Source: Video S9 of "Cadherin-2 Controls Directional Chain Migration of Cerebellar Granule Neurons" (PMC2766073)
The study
The authors film granule cells in the cerebellum of living zebrafish embryos by confocal time-lapse and test what the adhesion molecule Cadherin-2 does in their movement. Mutants lacking Cadherin-2 (pac-/-) are injected with cadherin-2 mRNA so that the neural tube forms; the protein is severely reduced by 48 hpf. These embryos are called pac-/-R.

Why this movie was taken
It is one of a set of transplantations between wild-type and pac-/-R embryos. Here 5 to 20 wild-type cells carrying gata1:GFP, which labels granule cells, were moved at about 4 hpf into a pac-/-R host. Only donor granule cells carry GFP; host cells are unlabelled. Dorsal view of one cerebellar lobe, maximum intensity projections, starting at 50 hpf. Dashed lines mark the midbrain-hindbrain boundary (MHB, left) and the upper rhombic lip (URL, right), where granule cells arise. Arrows and coloured marks were added by the authors; the last frame shows coloured arrows on black. Frame interval and scale are not given.

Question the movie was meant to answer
How do wild-type granule cells behave when the surrounding cerebellum lacks Cadherin-2?

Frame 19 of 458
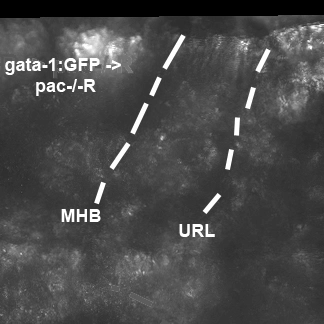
Granule cells are born in the upper rhombic lip (URL), the germinal strip at the back edge of the cerebellum. In normal zebrafish embryos they leave it in contact with one another and move anteriorly and laterally, toward and then along the midbrain-hindbrain boundary (MHB), so an oblique course is the normal one. Cadherin-2 binds mainly to Cadherin-2 on a neighbouring cell and couples through catenins to actin, so it can supply grip that is made and released, and perhaps also help orient a moving cell. Here the wild-type donor cells can make Cadherin-2, but the host cells around them have little left to bind. If a granule cell needs the protein only in itself and its fellow donors, donors should still take the antero-lateral route; if it needs a partner on the host cells, their movement should falter or lose direction.

At the start, the territory between URL and MHB holds only weak, diffuse signal and one small, compact bright spot partway across, with a fainter one beside it. The spot may be a donor granule cell that has already left the URL, but its outline and processes are unresolved. The larger bright patches outside this territory cannot be assigned to granule cells and may be background fluorescence. A single frame gives no direction or speed.

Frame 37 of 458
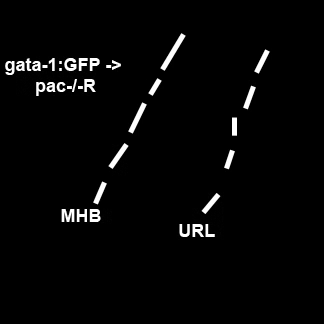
This frame tells us nothing about the granule cells. The possible donor cell between the URL and MHB, the diffuse tissue signal and the bright patches outside the cerebellum are all missing together, leaving only the authors' labels and boundary lines on black. That pattern means a blank frame in the edited movie rather than a biological loss. A dying donor cell, or one that switched off gata1:GFP, would lose its own signal and leave the surrounding background in place, and GFP already made is stable enough to persist for many hours. A cell moving out of the imaged depth would likewise leave the rest of the tissue visible.

Whether the candidate cell advanced toward the MHB, stalled or turned back is therefore unknown for this interval, and the question of whether wild-type cells need Cadherin-2 on their neighbours stays open.

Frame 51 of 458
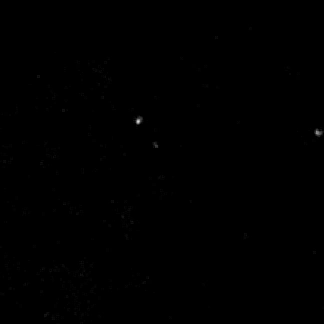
GFP signal is back, which supports reading the earlier blank as an edit rather than loss of the donor cells. A bright compact spot and a fainter one lie close together, probably donor granule cells inside the cerebellum. How far they have come toward the MHB cannot be read: the boundary lines are gone, and the brightest spot sits at a different place in the field from the spot in the opening still. The field may have been re-registered between the still and the recording, so a spot that seems to lie on the old boundary line need not be at the MHB. It may simply be the same cell, unmoved.

No migration can be claimed over this interval, because the blank breaks the track and the fainter spot does not match the earlier pair in spacing. The diffuse tissue signal is nearly absent, so the image is probably dimmed and weaker cells or fine processes may be hidden. A third spot lies far behind, apparently beyond the URL, and cannot be assigned to a granule cell.

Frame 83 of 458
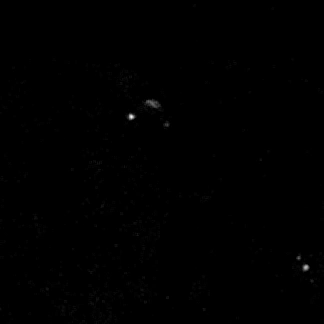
The two putative wild-type donor cells in the cerebellum are active, but they do not move together or steadily. The brighter one stays compact and creeps slightly anteriorly. The fainter one first travels laterally and back toward the URL, pauses, then turns and regains nearly all of the anterior ground it had lost, keeping its lateral gain. It can therefore move and change heading, but one cell cannot show that its direction is poorly held because host cells lack Cadherin-2: wild-type donors in wild-type hosts also loop and backtrack, as the companion transplant shows. Tissue drift would carry both cells the same way, so it does not explain their opposite movements.

A broad, dim signal appears beside them late in the interval, perhaps a cell entering the imaged depth or turning on GFP. Far behind, a cluster of two or three rounded bodies moves away from the MHB. It could be misdirected donor cells or fragments of a dying cell; without the boundary lines, its place relative to the URL is uncertain.

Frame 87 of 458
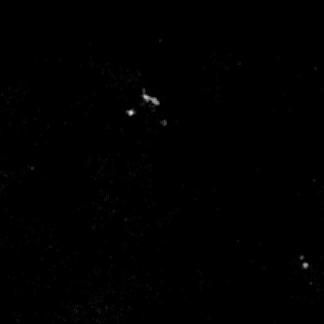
The newest donor signal beside the pair takes on a migrating form: the broad, dim patch brightens and resolves into an elongated, two-lobed body with a thin process extending from its lateral end, nearer the MHB. The two lobes could be one stretched cell or two donor cells in contact. Such processes are usually actin-driven protrusions that probe for neighbours to grip. Here most of those neighbours are host cells, which offer little Cadherin-2. The process points mainly along the MHB and partly toward it, as an antero-lateral route would require, but the body hardly advances relative to the cell beside it, so it shows polarity and not yet guidance. A cell coming more fully into the imaged depth could add to the change of shape.

The authors' arrow briefly singles out the brightest cell, so it is probably a donor granule cell they follow. It shifts sideways without clearly approaching the MHB, and the distant cluster shifts slightly the same way, so some of this is probably tissue drift. The fainter cell continues its small anterior recovery.

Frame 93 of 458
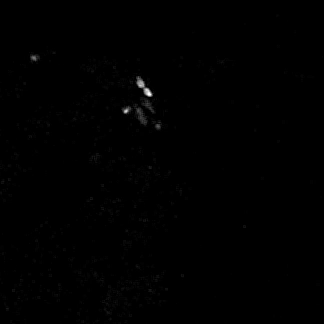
The elongated donor body now looks like two wild-type granule cells migrating in tandem. A narrow waist forms, and the thin, dim front part fills out into an oval about as large as the rear one while the process ahead shortens. The two ovals stay in contact, as Cadherin-2 on both partners would allow. One cell squeezing its contents into a leading process could look similar; division is less likely because no rounding preceded the split.

The pair lines up more along the MHB and advances on an oblique course, gaining at least as much ground toward the MHB as along it. Its anterior gain is nearly twice that of the two neighbouring cells, and the fainter neighbour moves along the MHB in the opposite direction, so tissue drift does not account for the pair's travel. Contact between two Cadherin-2-bearing cells may give them grip that the host cells do not.

Two dim elongated signals appear behind the pair, perhaps more donor cells. The distant cluster vanishes abruptly as a spot appears far anteriorly, probably a change in imaged depth or field rather than death or migration.

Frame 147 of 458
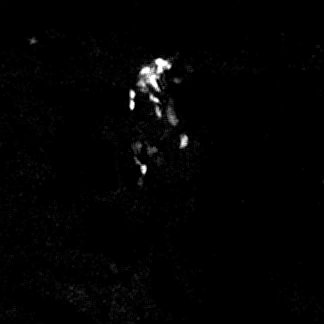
Wild-type donor granule cells find and join one another while moving antero-laterally. Visible bodies rise from about five to a dozen or more, probably as cells switch on gata1:GFP or enter the imaged depth. A bright body behind the group extends a long process to the cells ahead, then follows that line and resolves into two bright bodies that merge with the dense cluster. Such movement fits a process gripping ahead and actomyosin bringing up the cell body.

The authors' paired arrows follow a second encounter. The small anterior donor barely moves while it is apart from its neighbours; the elongated donor behind runs forward until it touches it, and both then appear at the anterior edge of the cluster, the small cell having shifted quickly along the MHB. Cadherin-2 on both donors could supply grip that host cells cannot, but timing alone does not show that contact caused the movement. The diffuse tissue signal shifts far less than these cells, so drift explains little of their travel.

At the anterior edge, one elongated body later gives way to two touching ovals: division, constriction or two cells meeting remain possible. Other donors appear behind, one with a thin process.

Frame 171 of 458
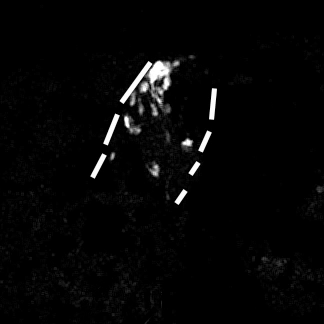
At least two wild-type donor cells now travel toward the MHB and reach it or nearly so, so a Cadherin-2-poor host does not abolish anterior movement. The bright cell with the process first moves diagonally, both anteriorly and along the MHB, then stops beside it and bends. A smaller cell then advances more directly and also halts there. A donor near the URL shifts slightly the opposite way, so drift does not explain these advances.

That URL-side cell extends a long process toward the dense cluster, but its body does not follow and the process is lost from view; perhaps it found no firm grip. Another rear cell barely moves, though it sends out short forked processes. Protrusion and body movement are thus uncoupled in some donors but not others.

Elongated bodies and thin strands now fan from the cluster along the MHB. They may be donor-donor contacts or early axons; GFP cannot show whether Cadherin-2 joins them.

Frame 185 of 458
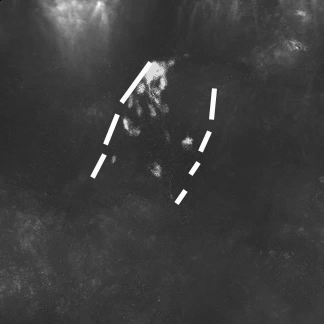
The wild-type donor granule cells largely hold their positions relative to one another. The dense cluster comes closer to the MHB line, but its fan of elongated cells moves with it, while the donor near the URL, the rear cell and the cells beside the MHB each shift slightly in a different direction. Together these shifts fit a small rotation of the whole lobe beneath the fixed boundary lines, so the cluster's approach is probably not migration. The bent cell keeps its shape beside the MHB, and the URL-side cell keeps short protrusions without its body advancing.

Cohesion among donors, or simply too little elapsed time, could explain the stable arrangement. The surrounding tissue signal has returned through a display change and does not report new GFP expression.

Rotation also weakens my earlier argument that opposite movement of a URL-side donor rules out tissue motion.

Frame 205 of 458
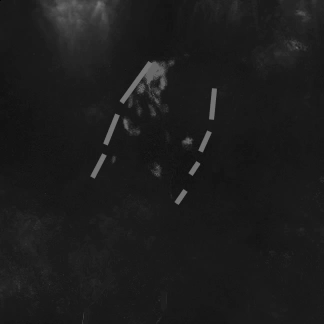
The wild-type donor granule cells show no measurable behaviour here: every cell body and process keeps the same position and shape while cells, tissue background and the authors' boundary lines dim together. This is a held image fading out, not loss of gata1:GFP or cell death, and its stillness is no evidence that the cells have stopped or adhere firmly.

The held arrangement is still informative. Most visible donors sit in the dense cluster and its fan at one end of the MHB, and the bent cell and a small one lie beside the line, while two donors with irregular, short-processed outlines remain well behind, one close to the URL. In a host with little Cadherin-2, wild-type cells can therefore occupy the normal target region, but not all have done so. The stragglers might lack grip or direction, or simply have left the URL later; positions alone cannot decide.

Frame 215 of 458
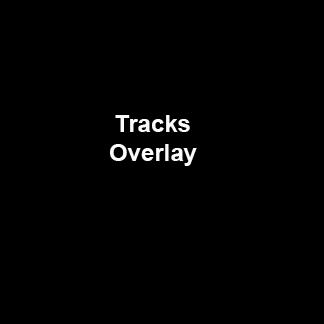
The donor granule cells do nothing observable here: the held image finishes fading and gives way to a title, "Tracks Overlay". This confirms that the dimming was an edit and not a loss of gata1:GFP. The authors probably now replay the same recording with cell paths drawn on it, so any cells seen next would be the same wild-type donors, not a second experiment.

Tracks could address what still images could not: whether a donor that ends beside the MHB came directly from the URL or wandered and reversed on the way. If Cadherin-2 needs partners on host cells to keep a cell on course, paths should be long and winding for little anterior gain. Fairly straight paths would instead suggest that the cell's own Cadherin-2, or contact with fellow donors, is enough. Rotation of the lobe could bend or lengthen every path, so differences between neighbouring tracks will be more telling than any one track.

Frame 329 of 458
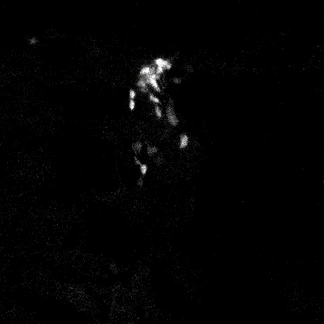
The wild-type donor granule cells move persistently and in one shared antero-lateral direction in this Cadherin-2-poor host. The replay follows six of them in turn. Their paths are fairly smooth, with net displacement about 0.7 to 0.9 of path length, and judged against the boundary seen earlier most gain about as much ground toward the MHB as along it, or more. Wild-type granule cells in normal embryos take the same slanted route, so the slant is not a steering defect, and the winding paths expected of cells without usable partners are not seen.

The overlay also settles who moves. The tandem ovals are followed as two donors, one behind the other. The next cell first makes a tight knot, hardly moving, then runs forward to the small anterior donor. The bright body with the long process is followed as two donors that travel together into the cluster. Donor-donor contact is thus common along these routes, and Cadherin-2 on both partners may support it. Some slow drift may add to the paths.

The last tracked donor extends a side process toward the MHB. Once tracking has ended, two touching ovals lie at its place, their origin unresolved, and more donors become visible behind.

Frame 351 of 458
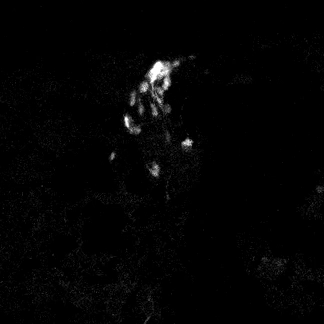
The wild-type donor granule cells travel antero-laterally, gaining ground toward the MHB while closing on their fellow donors. This replays cells already described, so it is the same evidence seen again. The bright cell covers about equal distances toward the MHB and along it, its process ahead of it, then shortens the process and bends beside the boundary. Two dimmer cells move the same way beside it, perhaps joined by donor-donor Cadherin-2.

The small cell starts behind them and follows, then turns away from the group and toward the MHB, so my description of a direct advance covered only its last leg. The turn suggests a cell can leave its companions and still approach the boundary, as if responding to an anterior cue.

The URL-side cell holds a long process toward the cluster and withdraws it while its body stays nearly still, as expected if the tip cannot transmit traction. Strands now link the cluster to its fan.

The paired ovals at the anterior edge appear alternately as one body and two, which favours overlap or constriction over completed division.

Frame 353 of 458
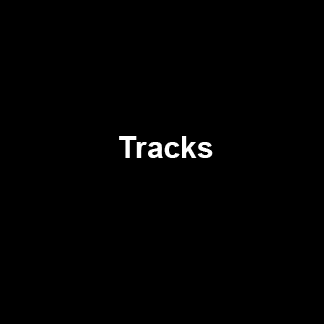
The donor granule cells do nothing observable here: the replay ends and a title, "Tracks", replaces the cells and tissue background together, so this is an edit and not loss of gata1:GFP or cell death. In the last view before it, the donors kept their uneven arrangement, with most in the dense cluster and its fan, the bent cell beside the MHB, and two short-processed cells well behind.

The authors probably show the paths alone next, again from these same cells, so they would add no independent evidence. Paths can separate two possible defects: winding tracks would mean that a cell fails to hold its polarity, whereas smooth tracks in mismatched directions would mean that it stays polarised but is poorly oriented to the MHB. They cannot show whether donors touched or whether Cadherin-2 joined them, and lobe rotation would still be included unless the authors corrected for it.

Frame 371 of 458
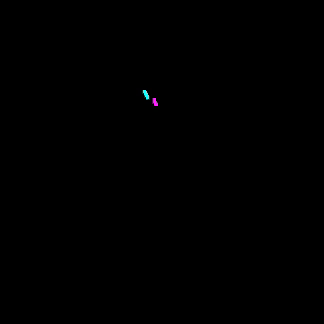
Two wild-type donor granule cells have begun to move, each leaving a short, nearly straight path. Each path grows from its posterior end, so both cells head antero-laterally, gaining about as much ground toward the MHB as along it if the boundary lies as in earlier views. The paths are close together, almost parallel and similar in length. In the replay they lie on the two touching ovals, so these are probably two donors advancing in contact, one ahead of the other. Neither doubles back, so nothing here suggests lost polarity, though the segments are too short to show whether either cell can hold a course.

The shared slant could mean that the two donors respond to the same cue or pull on each other through Cadherin-2. Drift or rotation of the lobe would also carry neighbours along together, and no stationary reference remains visible. Divergence of the two paths later would be better evidence of independent migration.

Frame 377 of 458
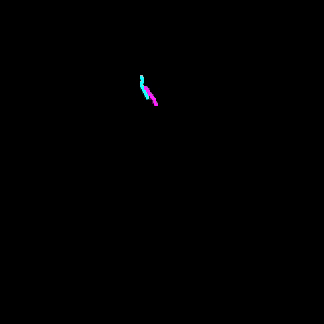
Both wild-type donor granule cells keep migrating antero-laterally. The posterior end of each path stays fixed while the other end lengthens, and neither makes a clear reversal, which fits maintained polarity. The follower moves more toward the MHB than along it. The leader does both about equally at first, then turns more nearly parallel to the MHB and gains less anteriorly, while the follower continues diagonally until its path lies beside ground the leader has just crossed. In normal embryos granule cells likewise approach the MHB and then run along it, so this turn need not be a fault.

Close neighbours carried by tissue drift or rotation should move almost identically, so these different headings suggest that at least one cell migrates independently, although small tracking errors could exaggerate the bend. In the replay the two bodies touch while these paths are drawn, so the follower may be guided by donor-donor contact, perhaps through Cadherin-2, where host cells offer few partners. Both may instead follow the same tissue route; paths and GFP cannot show which molecule joins them.

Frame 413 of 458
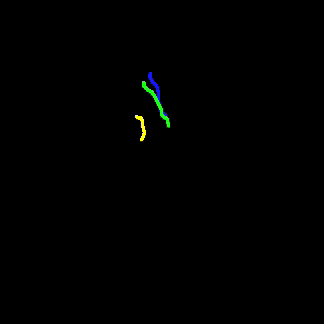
The wild-type donor granule cells keep moving, in bursts and along a shared antero-lateral route. One newly tracked cell barely shifts within a tight knot, then makes a long, nearly straight run, almost stops with a small hook and moves on a little. In the replay that run ends beside the small anterior donor. Other migrating neurons show such stop-and-go movement as actomyosin pulls the body after its leading process; here the pauses could reflect repeated searching for grip, on host cells or on a fellow donor.

The first leader hooks slightly back toward the URL while its follower retraces its bend, then swings anteriorly at the end. A later pair likewise shares a route, then separates, one cell turning more anteriorly. The last cell starts slightly posteriorly, then gains steadily both along the MHB and toward it, and finally turns anteriorly. These differing turns and speeds make drift alone unlikely, while shared routes fit donor-donor contact or a common tissue path. Tracks disappear because following ends, not necessarily because cells are lost.

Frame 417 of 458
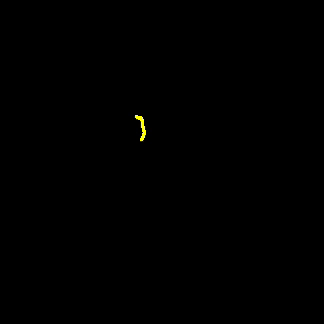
The last wild-type donor granule cell still being followed makes no measurable movement here: its path keeps the same length, shape and endpoint. The two neighbouring paths disappear whole, so their tracking has ended; this does not show that those cells died, stopped or left the cerebellum. The interval is short, so the remaining cell could simply be between the bursts of movement described before.

Its completed path shows both persistence and orientation. After a small posterior start, the cell held an antero-lateral course without backtracking, and its net displacement is divided about evenly between travel toward the MHB and along it. Most of the anterior gain came during the steady middle stretch and the rest in the final turn. So a donor among Cadherin-2-poor host cells can keep its polarity and approach the boundary, although it went less far than the other tracked cells. A tissue boundary or lobe rotation could also contribute to the bend.

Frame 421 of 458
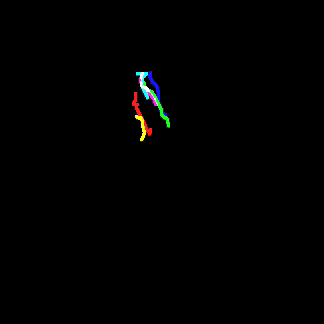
The wild-type donor granule cells share one directional bias in this Cadherin-2-poor host. The authors now draw the six completed paths together, a summary rather than new movement. All slant antero-laterally, with about as much travel toward the MHB as along it, or more, judged by its earlier position. Random wandering would have scattered the headings, so the cells stay polarised and follow a common course like that of granule cells in normal embryos.

Several paths converge and overlap toward one end of the MHB, as expected if donors follow or attract one another, perhaps through Cadherin-2, or use one tissue route. The overlay removes time, so crossing paths do not prove contact, and slow lobe drift could add to the shared slant. Their bends still differ: one ends in a short stretch running across the others, along the URL-MHB axis. Three paths stop at the same level, possibly the edge of the tracked field, so these ends need not be places where cells settled.

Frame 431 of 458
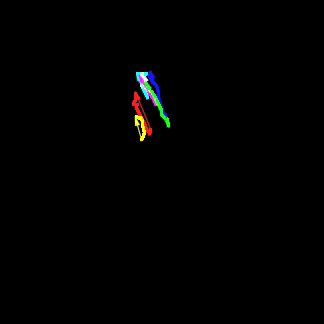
The wild-type donor granule cells end up displaced in nearly the same direction, although their individual routes bend differently. The authors add straight arrows joining the ends of the paths, so this summarises net displacement and shows no new movement. The readable arrowheads all lie at the antero-lateral end, and the six net headings are almost parallel. By the earlier position of the MHB, most cells gain at least as much ground toward it as along it. Net displacement is about 0.7 to 0.9 of path length, so little movement was lost to wandering; the path with a hook, the one that began with a knot and the bowed one deviate most, yet all end on the shared heading.

The donors are therefore both persistent and well coordinated among host cells with little Cadherin-2. Donor-donor Cadherin-2 contact could coordinate them, but a common cue, tissue route or lobe drift would also align the arrows. The heading is not abnormal in itself: wild-type donors in a wild-type host also move antero-laterally as a group in the companion transplant.

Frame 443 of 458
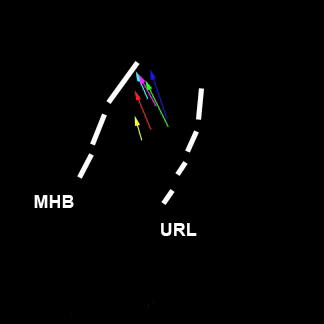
In a host with little Cadherin-2, the wild-type donor granule cells make directed progress toward the MHB. The curved paths fade and the boundary lines return around the net-displacement arrows, so this is a summary and not new movement, but it gives the arrows their anatomical reference. All six arrows run antero-laterally and almost parallel; most gain about as much distance toward the slanted MHB as along it, or more.

The companion transplants show what this means. Wild-type donors in a wild-type host move on a similar antero-lateral heading, whereas pac-/-R donors in a wild-type host scatter, most of their arrows pointing back toward the URL. Direction therefore follows the donor's own genotype rather than the host's: a granule cell's own Cadherin-2, perhaps engaged with fellow donors or residual host protein, is probably enough to couple grip to polarity. Facial motor neurons likewise lose direction when Cadherin-2 function is blocked within them alone [PMC5055392]. The starts lie within the cerebellum, so departure from the URL is untested, and lobe drift may contribute.

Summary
Granule cells arise in the URL and travel antero-laterally, toward and then along the MHB, gripping neighbours as actomyosin pulls the cell body after the leading process. Cadherin-2 can supply grip when both partners carry it. Wild-type donors have it here; their host neighbours have little. The movie starts at 50 hpf, but its frame interval is unknown and it replays the same cells, so frame numbers are not elapsed time.

A few donors are visible at frames 51–93; one loses and regains ground, and a tandem pair advances. By frame 147 a dozen or more are visible, many meeting in a dense cluster. At least two more reach or nearly reach the MHB by frame 171, while two others lag behind through frame 205. The replay (from 233) and tracks (365–417) follow six donors, with bursts, turns and shared routes. Their net-displacement arrows at frame 443 are almost parallel and antero-lateral, most gaining about as much ground toward the MHB as along it, or more. Tissue drift is small beside these paths.

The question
In a cerebellum with little Cadherin-2, wild-type granule cells stay motile, and the tracked ones advance toward the MHB persistently (net displacement about 0.7 to 0.9 of path length) and on a common heading. Cell advance is visible at frame 171, individual routes at 377–417, and direction relative to anatomy at 443. The companion transplants give the comparison: wild-type donors in a wild-type host head antero-laterally in a similar way, whereas pac-/-R donors in a wild-type host scatter, most of them ending nearer the URL. Direction therefore follows the donor's genotype, so host Cadherin-2 at normal levels is not essential and the cell's own protein is probably what matters.

The answer is partial. Donors may have gripped each other, residual host protein may remain, only six chosen cells were tracked, and lagging donors are not among them. No tracked start lies at the URL, and without a time and length scale speed cannot be compared.

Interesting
1. Donors often travel in touching pairs: the tandem pair (93, tracks at 377), and two bright cells that enter the cluster together (113–133). Donors may guide one another, perhaps through Cadherin-2; confidence is good for the contact and moderate to low for guidance, since a tissue path could align them. Transplanting single donors, or ablating the leader, would test this.

2. One cell stays within a tight knot, then makes a long, nearly straight run that ends beside a small donor (103–121; track at 383–397). That small donor had barely moved while apart, and then shifts quickly along the MHB. Pauses may be searches for grip or for polarity, and contact may release them; confidence is good for the pause, low for its cause. Imaging actin, the centrosome and tagged Cadherin-2 in wild-type and Cadherin-2-poor hosts would show what precedes each run.

3. The URL-side donor extends a long process that then withdraws or is lost from view, while its body hardly moves (157–171; replay to 351). Its tip may fail to transmit traction, or the cell may be immature; moderate confidence in the uncoupling, low in its cause. Tracking such cells for longer, and supplying Cadherin-2-positive host neighbours locally, would distinguish these.

